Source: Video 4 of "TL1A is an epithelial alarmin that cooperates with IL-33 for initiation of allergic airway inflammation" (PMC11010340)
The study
The authors stimulate cultured mouse lung ILC2s with the cytokine IL-33, alone or combined with TL1A, compare the resulting cells, and transfer them into naive mice to test what they do in the airways.

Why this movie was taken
It is part of a check on how the two cell preparations reach and behave in the lung soon after transfer. Both were injected intravenously into the same wild-type C57BL/6J host (6 × 10^5 of each) and filmed by two-photon intravital microscopy through a thoracic window in an anaesthetised, ventilated mouse, about 2 h after transfer. Green: ILC2s stimulated with IL-33 alone (CFSE dye). Red: ILC2s stimulated with IL-33 plus TL1A (CTO dye). Dark blue: blood vessels (Evans Blue). Light blue: collagen fibres (second harmonic generation). Single panel; one image about every minute, printed clock 0:00:00 to 1:58:59 (h:min:s); playback speed 600. Scale bar 20 µm.

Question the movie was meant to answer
Are both cell populations present in the lung in the first hours after transfer, and how do their shape and movement compare?

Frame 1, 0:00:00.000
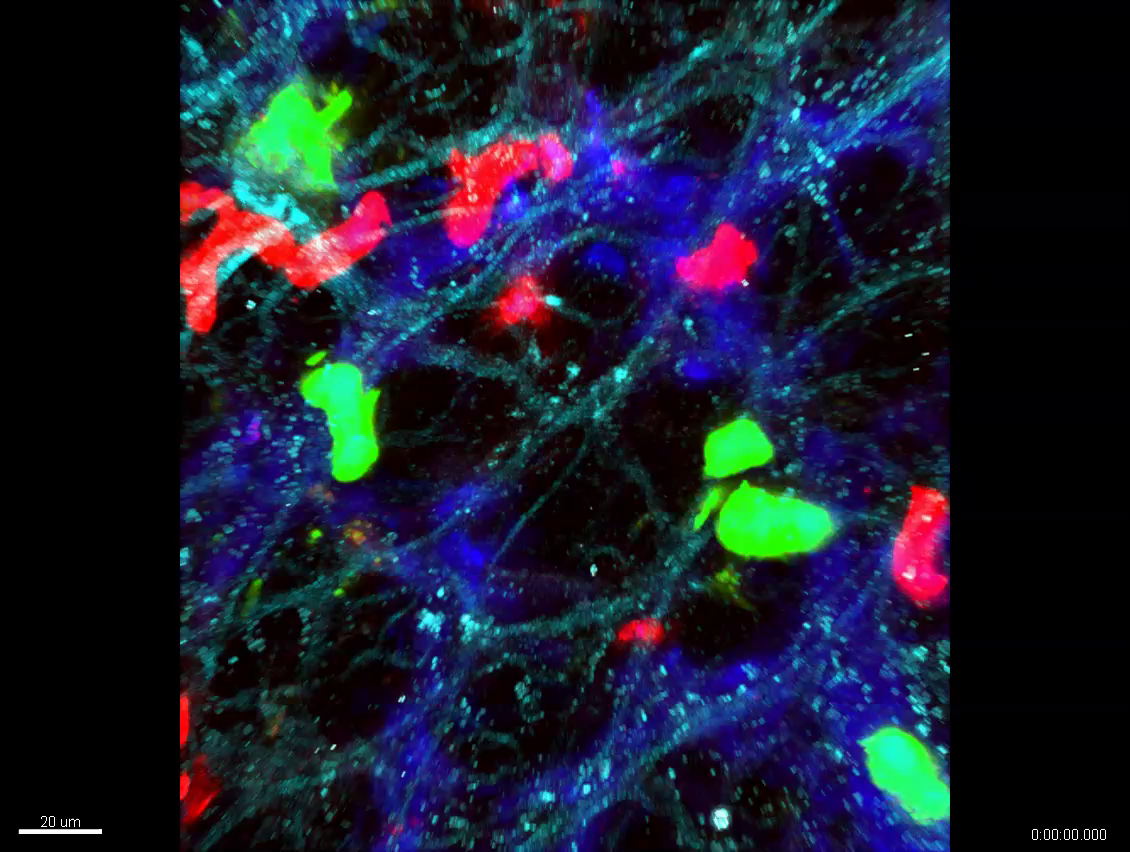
Alveolar lung is a mesh of thin walls around air spaces, carrying dense capillaries and supported by collagen. Here Evans Blue marks the blood compartment and second harmonic signal the fibres, while the rounded unlabelled gaps are probably alveolar air spaces. ILC2s normally live in lung tissue, where epithelial alarm cytokines activate them. From other work, IL-33 acts through ST2, and TL1A acts through DR3 and can make lung ILC2s produce IL-13 (PMC8299868). Cells injected intravenously meet the lung capillaries early and can lodge there, before crawling, crossing the endothelium or leaving with the blood. The experiment asks whether adding TL1A changes that early behaviour in a shared host.

About 2 h after transfer, both populations are already in the lung. Several IL-33-only cells are broad and compact, though one is bent and about 30 µm long and another ragged with a projection. The IL-33 plus TL1A cells include long, bent bodies tens of micrometres in length, some perhaps several cells end to end, alongside compact ones, so shapes overlap from the start. Such bending could reflect active crawling or moulding to narrow capillaries. Many cells overlap Evans Blue regions, but overlap in what looks like a depth projection cannot prove they are intravascular. One frame cannot show who is moving.

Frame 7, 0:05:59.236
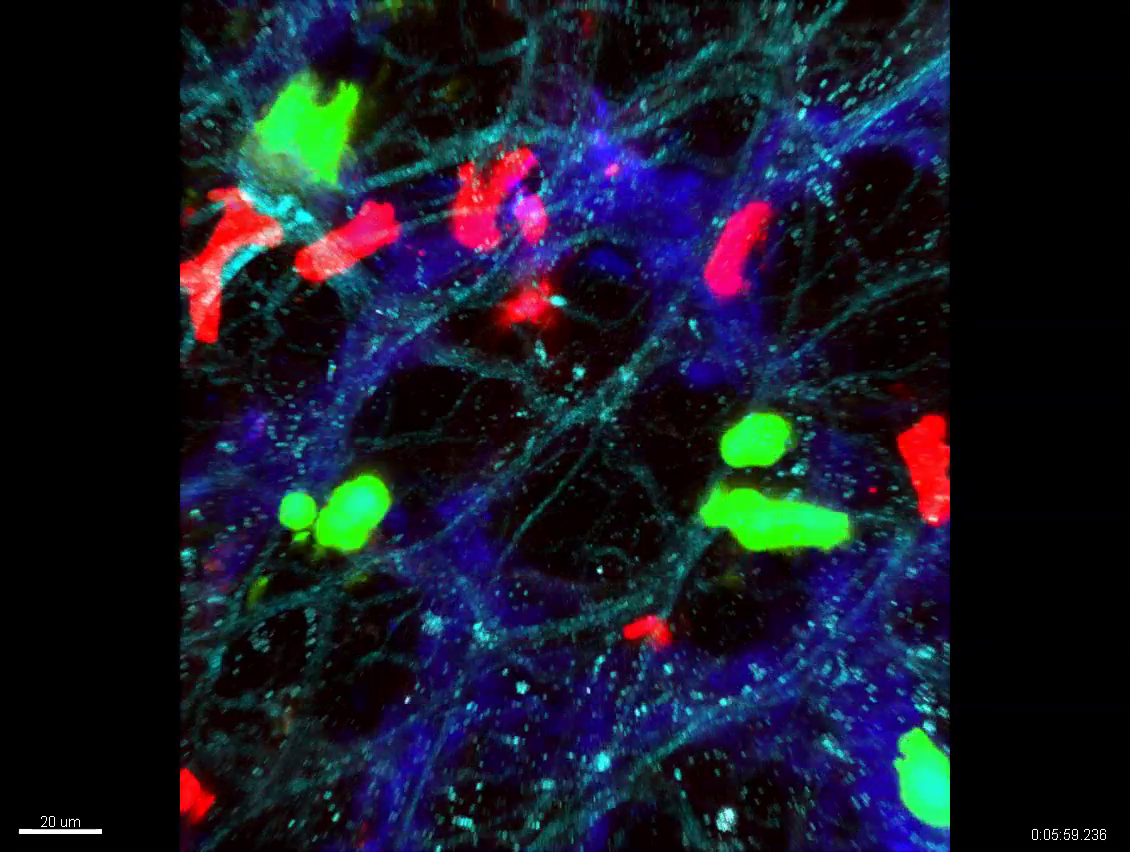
Both populations are actively reshaping while mostly staying lodged, which suggests adhesive probing within narrow lung spaces. The paired IL-33-only cells remain near each other as one rounds up and the other goes from a smooth oval through a lobed form to an elongated one, probably by actin remodelling. One IL-33 plus TL1A cell at the tissue margin advances about 20 µm over six minutes, roughly 3 µm/min and consistent with crawling; another lengthens with little net travel. The long IL-33 plus TL1A assemblies also come apart, one opening a gap and another's end moving around to its side, which supports the earlier guess that some were several cells.

One elongated IL-33-only cell barely creeps for five minutes, then within a minute shortens into a rounded body about 20 µm farther on, with a small sphere beside it. It keeps nearly the same projected area and settles over the place its leading end had reached, so it is probably the same cell. Sudden release of its rear grip, or detachment and recapture in flow, would explain the lurch better than steady crawling. The sphere could be a fragment or a small cell.

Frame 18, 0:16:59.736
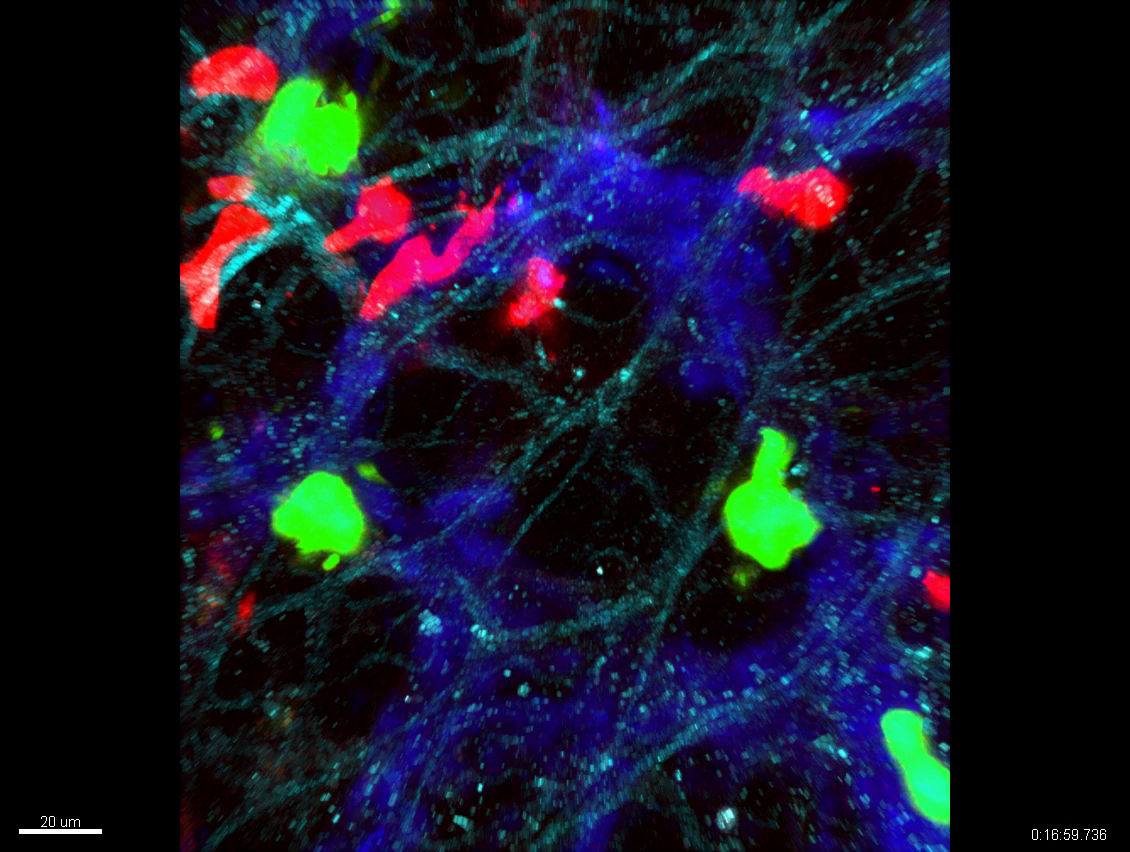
A difference in behaviour is emerging: several IL-33 plus TL1A cells now travel, while the IL-33-only cells mainly reshape in place. One IL-33 plus TL1A cell bends along the vessel-rich tissue and shifts about 20 µm in 11 minutes, ending with a broad end and a narrow one. The cell that had advanced along the tissue edge reverses and goes nearly 30 µm back, so it travels without holding one direction. A third stretches to over 40 µm with thin tips as its bulk shifts. Speeds of 2–3 µm/min suit actin-driven crawling, whether inside capillaries or outside them. A small rounded piece leaves the bent assembly near its side and reaches the central IL-33 plus TL1A cell by about 12 minutes, further evidence that the assembly held more than one cell. A small cell or fragment seems to cover about 40 µm in three minutes before disappearing, and a new cell appears within two minutes; flow or movement in depth could explain both.

The two IL-33-only neighbours close their gap, then share one outline: a broad body with a narrow stalk. Contact or overlap in depth is likelier than fusion. The jumped cell stays put, its small sphere no longer separate. The long IL-33 plus TL1A assembly at the margin also stays, so mobility varies within that population.

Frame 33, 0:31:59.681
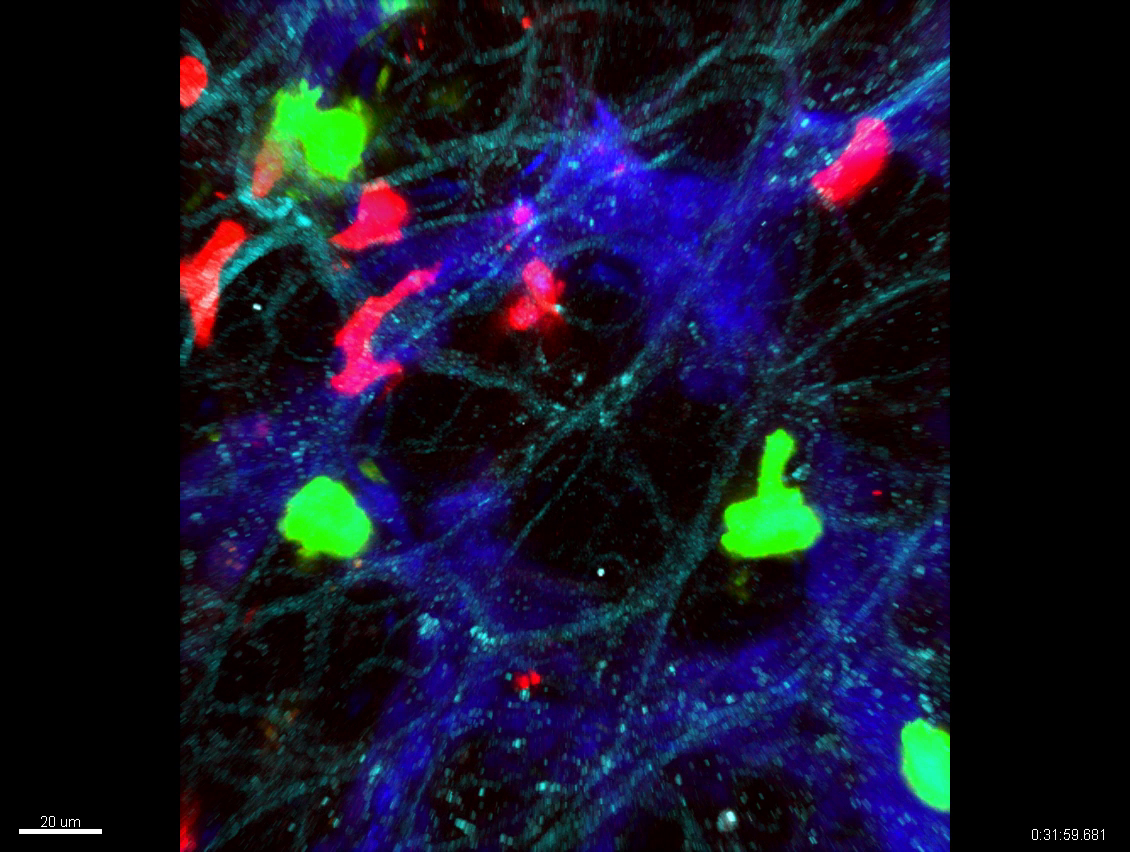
The most mobile IL-33 plus TL1A cell now appears to test more than one path before committing. It straightens along the vessel-rich strip, then from about 24 minutes pushes an arm sideways. By 30 minutes the arm reaches roughly 20 µm and ends in a bead-like tip, but two minutes later it is gone and the cell's front lies farther along the strip. Both ends have advanced about 20 µm or more in 15 minutes, so the whole body moved at about 1.5 µm/min. Competing actin-rich fronts, with one retracted by myosin, would probably explain this, although the bead could be a separate fragment.

Another IL-33 plus TL1A cell shifts about 15 µm, while the assembly beside the collagen stays. The resident IL-33-only cells remain lodged; the stalked pair keeps its stalk as its base flattens. Two extra IL-33-only cells each show up in a single image, a compact one near 22 minutes and a fainter, speckled one near 31 minutes, both over vessel-rich tissue. They were probably passing in blood or briefly caught, so this population also includes cells that are not lodged.

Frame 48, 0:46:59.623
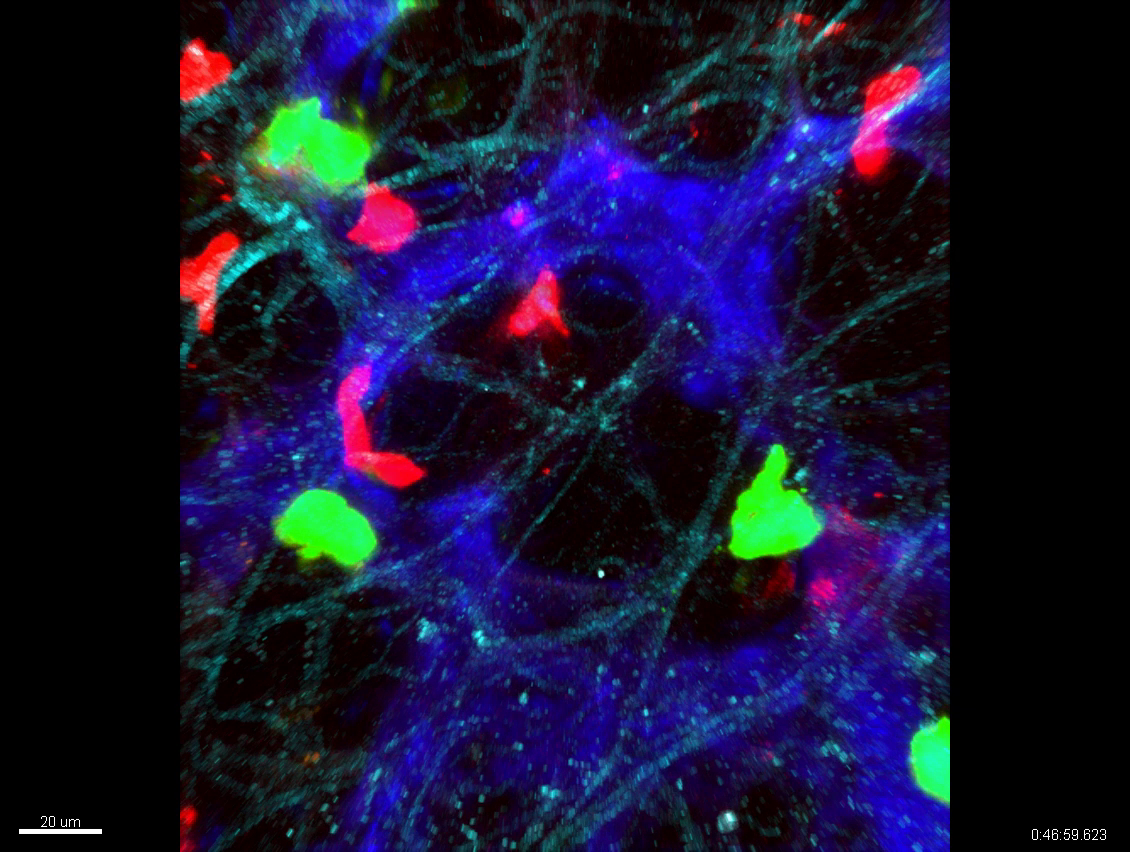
The most mobile IL-33 plus TL1A cell strengthens the path-testing reading: its front forks where the vessel-rich strip divides, and its rear follows only after one branch wins. Between 34 and 37 minutes, two arms extend while the rear barely moves. By 40 minutes one arm is gone and the other reaches the lodged IL-33-only cell, stretching the body to nearly 50 µm. By 44 minutes the front has turned sharply away, and the rear, drawn in since about 37 minutes, has advanced some 25 µm by the end, about 2.5 µm/min. Myosin-driven contraction probably pulls it in. The turn could reflect an obstacle or simply the shape of the space; contact between the two cells is unproven.

A second IL-33 plus TL1A cell shifts about 13 µm, whereas another extends a lobe, then rounds up in place. The IL-33-only cells still only reshape: the stalked pair pushes out a foot and withdraws it. A hazy IL-33 plus TL1A signal about 20 µm across appears near the pair within one minute, at 35 minutes, too suddenly for a slow crawl into the field. Its dense part shrinks to less than half by 43 minutes as the label around it spreads thinly, so the arriving cell is probably breaking up or sinking out of focus.

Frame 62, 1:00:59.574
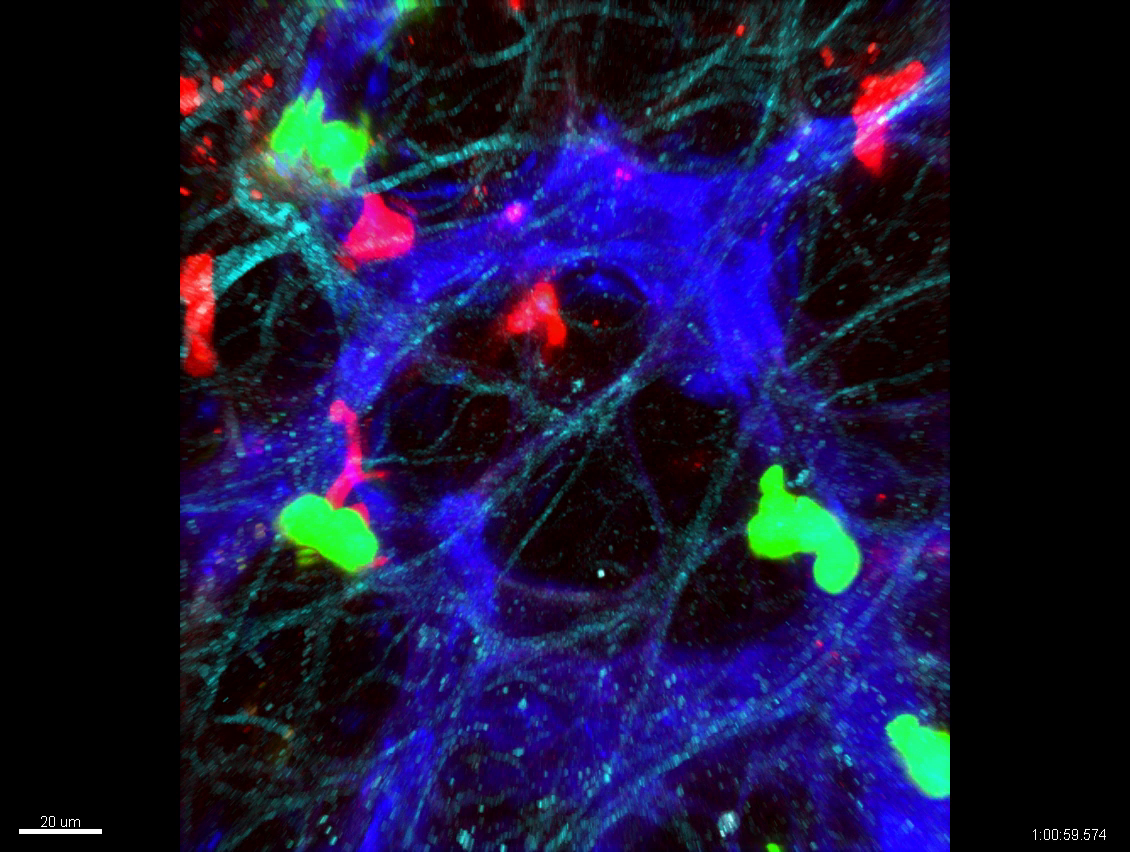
The contrast between the populations is narrowing: the IL-33-only pair now makes a directed extension, while the most mobile IL-33 plus TL1A cell slows beside the other lodged IL-33-only cell. The pair's stalk thins and beads by about 49 minutes, then shortens. From 56 minutes a broad lobe pushes out the opposite side, its end advancing roughly 15 µm in five minutes as the body shifts the same way. Actin-driven protrusion with rear retraction would probably explain this, though the two neighbours could be separating.

The mobile IL-33 plus TL1A cell's rear advances about 7 µm by 52 minutes, then nearly stalls. One arm reaches the IL-33-only cell while another regrows sideways and is withdrawn by 61 minutes. CTO signal now appears on that cell's far side, so the front may be squeezing past, above or below it.

A large, ragged IL-33-only cell lies along the vessel-rich strip in one image, at 57 minutes, and is gone a minute later, which fits passage or a brief stop in blood. The hazy cell signal fades. CTO-positive specks near the lobed IL-33-only cell rise from about three to a dozen between 48 and 60 minutes, possibly shed fragments of a shrinking neighbour.

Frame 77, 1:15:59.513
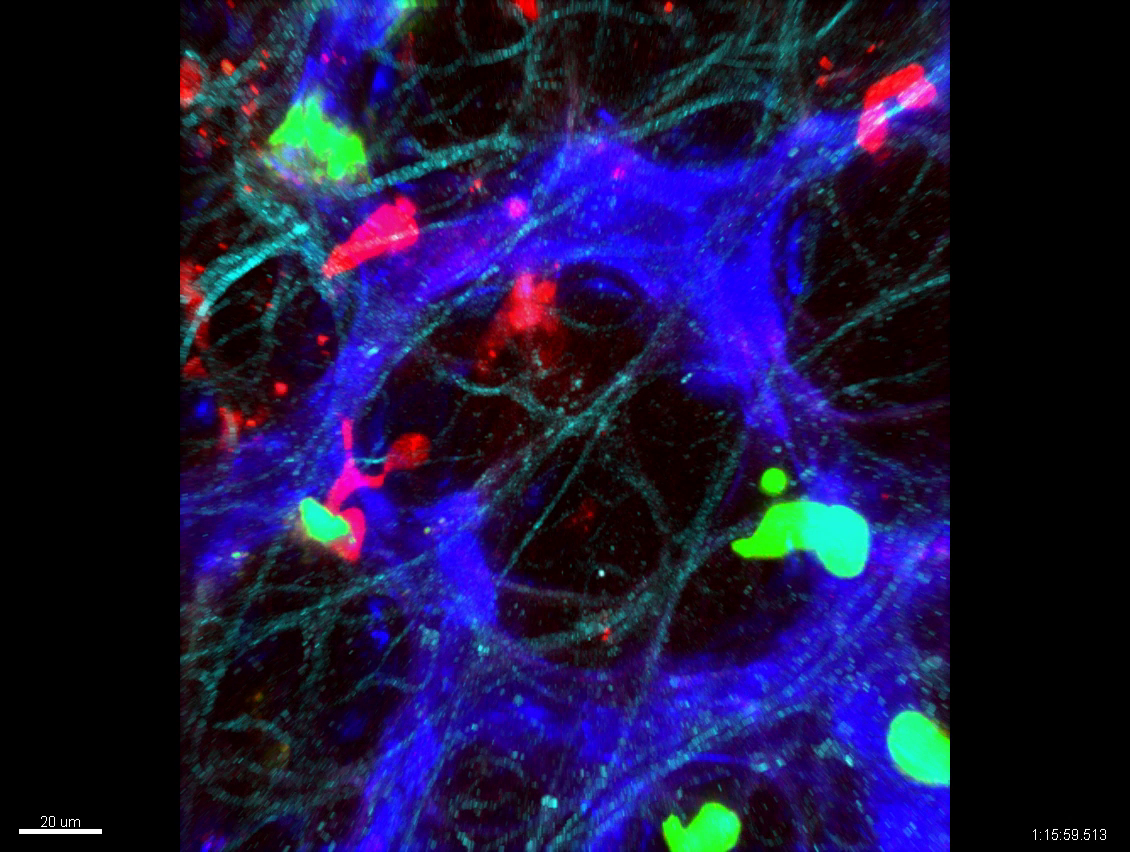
Some transferred cells now appear to come apart, while others stay put and probe. The clearest loss is in the IL-33-only cell beside the mobile crawler: between 1:03 and 1:04 one of its two lobes vanishes, halving its projected area and leaving beads and a drifting speck. Loss within a minute fits rupture, or departure of one of two overlapping cells, better than contraction. The gap uncovers the crawler's curved front, which had therefore passed above or below this neighbour.

The long IL-33 plus TL1A assembly at the tissue margin, lodged until now, stretches and sheds a rounded piece by about 68 minutes. By 76 minutes only dim remnants and specks remain, and the central CTO-labelled cell has become hazier. Death with fragmentation, shearing or laser damage could explain the breakup, and movement in depth some of the dimming; no death marker is present.

The crawler's tail advances only a few micrometres. Its side arm thickens, then from about 1:12 a dim sphere swells at the tip to roughly 10 µm as the arm narrows to a thin neck, perhaps a bleb filling from the arm, or a separate cell there.

The IL-33-only pair's stalk leaves a sphere, probably a pinched-off fragment, before the body extends another arm. A further IL-33-only cell enters, lodges, and extends and withdraws an arm, so probing is common to both populations.

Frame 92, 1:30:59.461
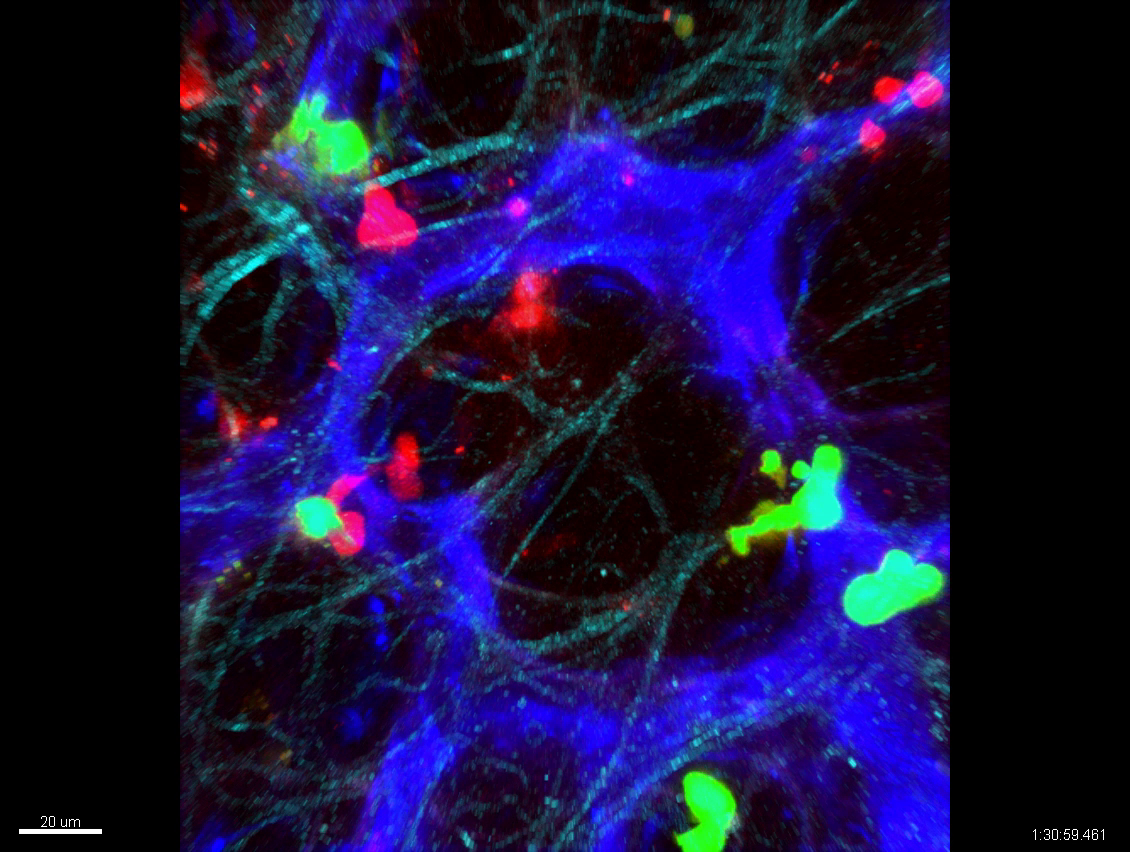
Breakup is no longer confined to the IL-33 plus TL1A cells. The IL-33-only pair withdraws its arm by 1:18 as its sphere fades, then raises a lobe by 1:24 that appears separate by 1:26. At 1:27 a faint cloud of CFSE surrounds the pair in one image, while the next cell stays sharp; a minute later the cloud is gone and the pair's air-space side has collapsed to a ragged arm. Sudden loss of soluble dye fits membrane rupture of one member better than simple separation, though no death marker confirms it. By 1:31 only small beads remain of the separate piece, beside the ragged arm and an upright lobe. The IL-33 plus TL1A cell along the vessel-rich strip similarly resolves into three rounded pieces, either fragments or separating cells.

The formerly mobile IL-33 plus TL1A cell draws in its tail about 13 µm, probably by myosin contraction, while its front stays beside the IL-33-only neighbour. Its bulb loses its visible neck, so the link was severed or became too thin to see.

An IL-33-only cell that had been lodged at the tissue margin moves about 34 µm within one minute, near 1:19, then lodges again and extends an arm. Its old site is left almost empty, so release and recapture in flow fits better than crawling, since T cells migrating in lymph nodes average little more than 10 µm/min (PMC4865483).

